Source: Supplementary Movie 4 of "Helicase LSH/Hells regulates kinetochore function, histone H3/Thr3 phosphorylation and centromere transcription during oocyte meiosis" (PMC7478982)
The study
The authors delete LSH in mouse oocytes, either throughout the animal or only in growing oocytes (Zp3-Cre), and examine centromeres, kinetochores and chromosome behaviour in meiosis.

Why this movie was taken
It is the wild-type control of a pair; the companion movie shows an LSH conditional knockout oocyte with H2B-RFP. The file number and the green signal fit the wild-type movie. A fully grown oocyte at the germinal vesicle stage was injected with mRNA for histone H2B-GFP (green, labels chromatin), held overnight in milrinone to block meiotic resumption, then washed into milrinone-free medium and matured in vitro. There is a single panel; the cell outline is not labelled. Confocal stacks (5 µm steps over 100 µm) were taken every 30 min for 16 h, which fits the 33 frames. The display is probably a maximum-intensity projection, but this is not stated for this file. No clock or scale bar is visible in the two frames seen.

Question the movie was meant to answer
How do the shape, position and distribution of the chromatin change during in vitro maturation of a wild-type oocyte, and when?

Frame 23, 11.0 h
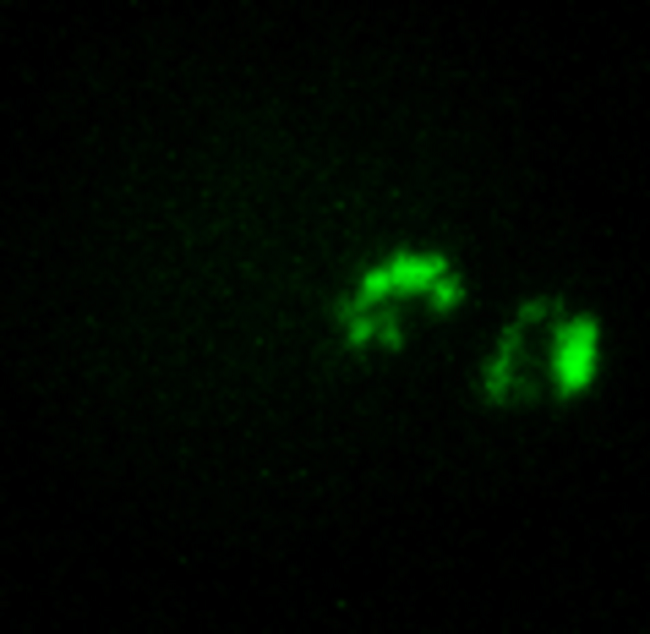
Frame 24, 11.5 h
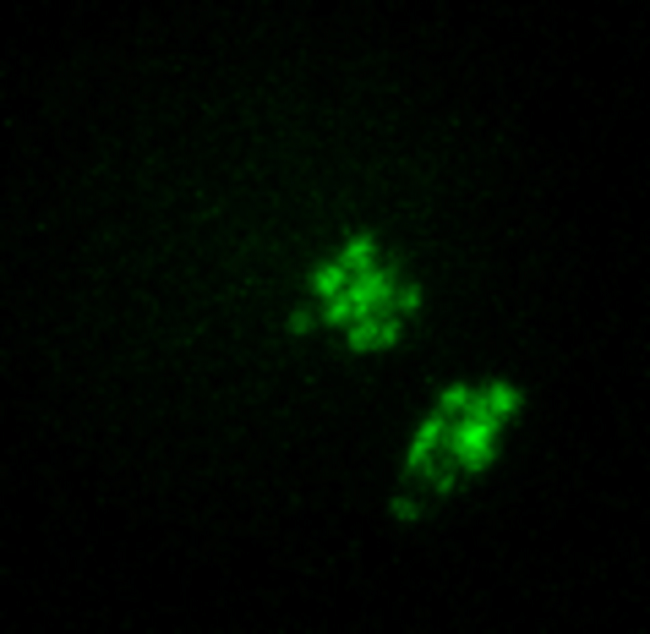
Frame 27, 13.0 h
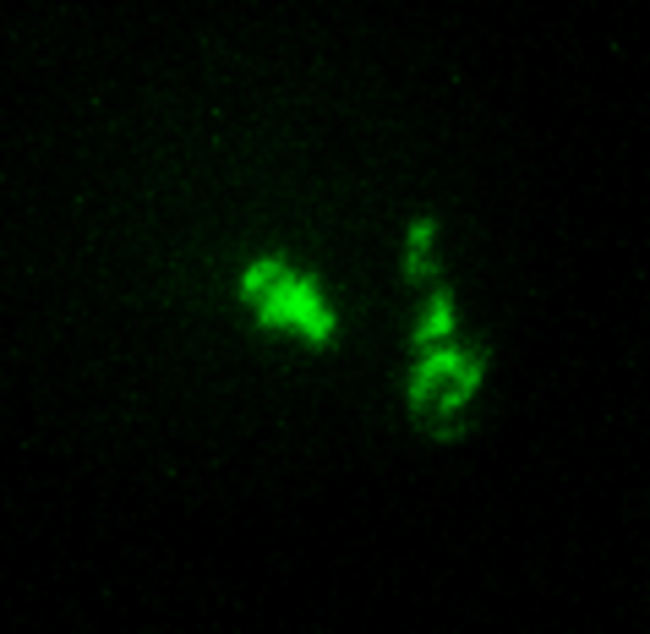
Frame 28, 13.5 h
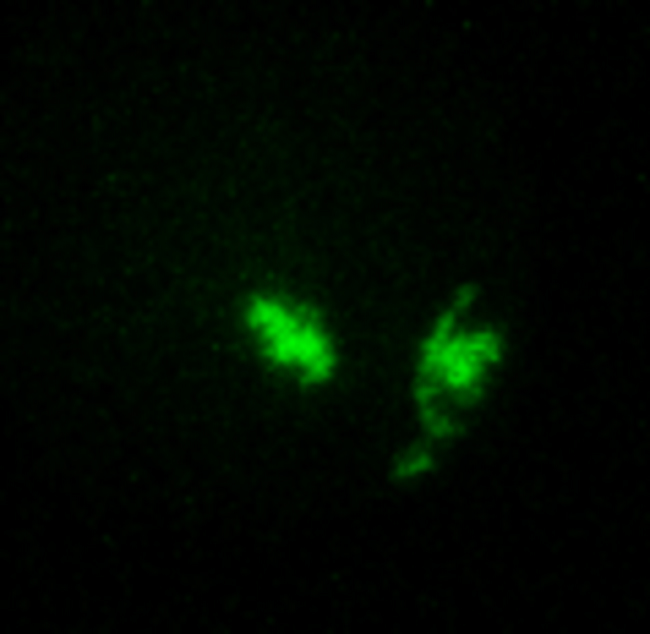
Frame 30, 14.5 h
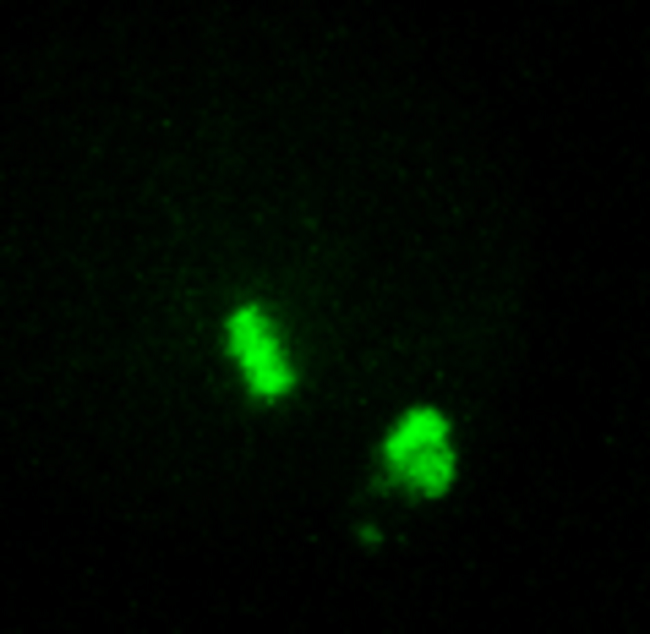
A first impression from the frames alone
Polar body chromosomes stretch into a long string, the free end appears to change sides, then all retract into one mass. Seen: the polar body set is a bright core with a dim lobe at 12.0 h, two lobes at 12.5 h and a string of ring, wedge and detached clump at 13.0 h, about twice as long as the egg's plate. At 13.5 h the detached or chained clump is at the opposite end. By 14.0 h there is an oval core with a curved tail, and by 14.5 h a compact mass. Known: first polar bodies often lose order and degenerate. Inference: passive scattering does not readily explain extension followed by retraction. A transient polar body spindle, an elastic chromatin or actin link, or contraction of the polar body could do so. The change of ends could be a half-turn of the polar body within 30 min or a real reversal of pulling. The plate barely turned from 13.0 to 13.5 h, so whole-oocyte rotation is an unlikely cause.

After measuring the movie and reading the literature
Discarded egg chromosomes stretch out, then clump together
In one normal mouse egg (1 of 1 filmed), the chromosomes thrown out into the first polar body keep changing shape for about four hours, spread once into a string of roughly 30 µm, and then gather into one dense clump, except for about one-twentieth that stays apart; what moves them was not tested.

What could not be tested comes first. Only chromatin was imaged, every 30 min, in projection, so neither depth nor cause can be read from this movie, and it shows one wild-type cell.

When a mouse egg divides it discards half its chromosomes into a small polar body. The reader saw this set stretch into a string, swap its free end, and pull back into one mass. The stretch and the compaction of the main body are there (1 of 1 wild-type polar body); the swap and the complete return are not established.

The set lengthens from 132 px at 12.0 h to 227 px at 13.0 h, and its main body shortens to 94 px by 15.0 h, while the egg plate stays at 131-145 px from 13.0 to 14.5 h. Polar body brightness per area is lowest when the string is longest. I estimate the string at 31-37 µm.

Three corrections matter. The set was already a 170 px bar at 10.5 h and spread again at 11.5 h. The upper clump at 13.0 h carries 10-13% of the signal and the lower bit at 13.5 h only 3-4.5%, with an upper arm still visible. And 2-5% stays apart in all five frames from 14.0 to 16.0 h, so total spread never falls below its 12.0 h value.

Could turning in depth explain it? In simulated maximum projections an end-on string keeps only 0.34-0.50 of its signal; a truly compacted one 0.75-0.88. The observed 0.87-1.05 disfavours pure turning, but some frames exceed both models, and length and signal are uncorrelated in this movie. The polar body does seem to roll. Whole-egg turning between 13.0 and 13.5 h is unlikely, as the reader argued.

The source paper holds the nearest case. Supplementary Fig. 4 shows two LSH mutant polar bodies: chromosomes spread in 2 of 2, one with a thin tail and a left-behind bit, and full gathering in 0 of 2. The paper does not remark on this. Fig. 5a shows our oocyte with a lens-shaped polar body that could hold the string, though the chromatin lies clearly along it in only 6 of 14 frames.

The simplest reading is loose chromosomes rearranged inside a flattened, changing polar body that finally clump, perhaps as it dies; PMC3179692 states that polar bodies degenerate. A residual spindle or contracting cortex stays possible and untested. Ten searches found no matching time course. What is left as new is one wild-type example of extension followed by compaction.

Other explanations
1. Projection only: a fixed elongated set turning in depth (p about 0.1). For: PB axis relative to egg-PB line 88°, 13°, 66° at 12.0, 12.5, 13.0 h; 5 µm steps. Test run: simulated maximum projections (the method stated in the paper) of a 30 µm rod give an end-on/side-on summed signal of 0.34-0.50 for axial blur of 1.5-5 µm; true compaction gives 0.75-0.88. Observed compact/string ratio: 1.02, 0.87, 1.05, 0.89 at 14.5-16.0 h. Pure end-on turning is disfavoured. Against my reading: the observed ratio also exceeds the compaction model in some frames; PB length and signal are uncorrelated (Spearman 0.16, p 0.58); the egg set, too (0.30, p 0.30; 0.12 without the 10.0 h frame), so the 10.0 h dip in the egg set (615) is a single case, and the PB also dips then (763). If this file is closer to a summed display, the test has no power.
2. Transient PB spindle (p about 0.15). For: chains, compact final mass, egg plate forming at the same time. Against: no stable plate or two equal moving groups; no tubulin.
3. Elastic chromatin tether pulling a clump back (p about 0.05). For: continuous signal at thresholds 25-35 at 13.0 h. Against: splits at 50; 2-5% never returns.
4. Half-turn of the PB, for the change of ends only. Match 13.0 to 13.5 h is 0.859 at 150° and 0.863 mirrored, against 0.79 unrotated; other pairs 0.73-0.97, so not distinctive. Unequal clumps speak against identity. Whole-oocyte rotation is unlikely in that interval, as the reader said: egg-PB direction 16° to 12°, plate axis 38° to 43°; it is possible from 12.5 to 13.0 h (52° to 16°).
5. Saturation, duplicate frames, bleaching: rejected.

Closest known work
PMC7478982 (source, opened), Supplementary Fig. 4, is the closest: first-PB chromosomes of two LSH mutants spread over hours, one with a tail and a left-behind bit. Same: loose set, tail, bit. Different: mutant, not remarked on, no return to a compact mass. PMC3179692 (opened, passages): states polar bodies are destined for degeneration; no chromosome shape in the passages read. PMC3690527 (opened, passages): Cdc42-GTP stays enriched in the first PB cortex until after cytokinesis and F-actin until complete emission, so cortical contraction is plausible; no string. PMC10654508 and PMC3220673 (opened, search words absent): nothing relevant found. PMC8448345, PMC9337984 (search openings only): second division or second polar body. All ten searches gave no report of first-PB chromosomes extending and recompacting; non-open papers were not reachable. Left as new: only the wild-type extension followed by compaction of the main body, n = 1.

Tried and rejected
End-swap by rotation and mirror matching: not distinctive. One object at both ends: rejected on signal share. Complete retraction: rejected in 5 of 5 late frames. Single episode: rejected. General alignment with the lens: only 6 of 14 frames above 65°. Length-signal correlation as a test of tilt: no relation found, so it is inconclusive. Earlier use of the 10.0 h egg dip as proof that the signal responds to tilt: withdrawn as a single case. Earlier statement that no other PB could be compared: corrected by Supplementary Fig. 4. A check Feret values include noise specks in some frames; a check values are used.

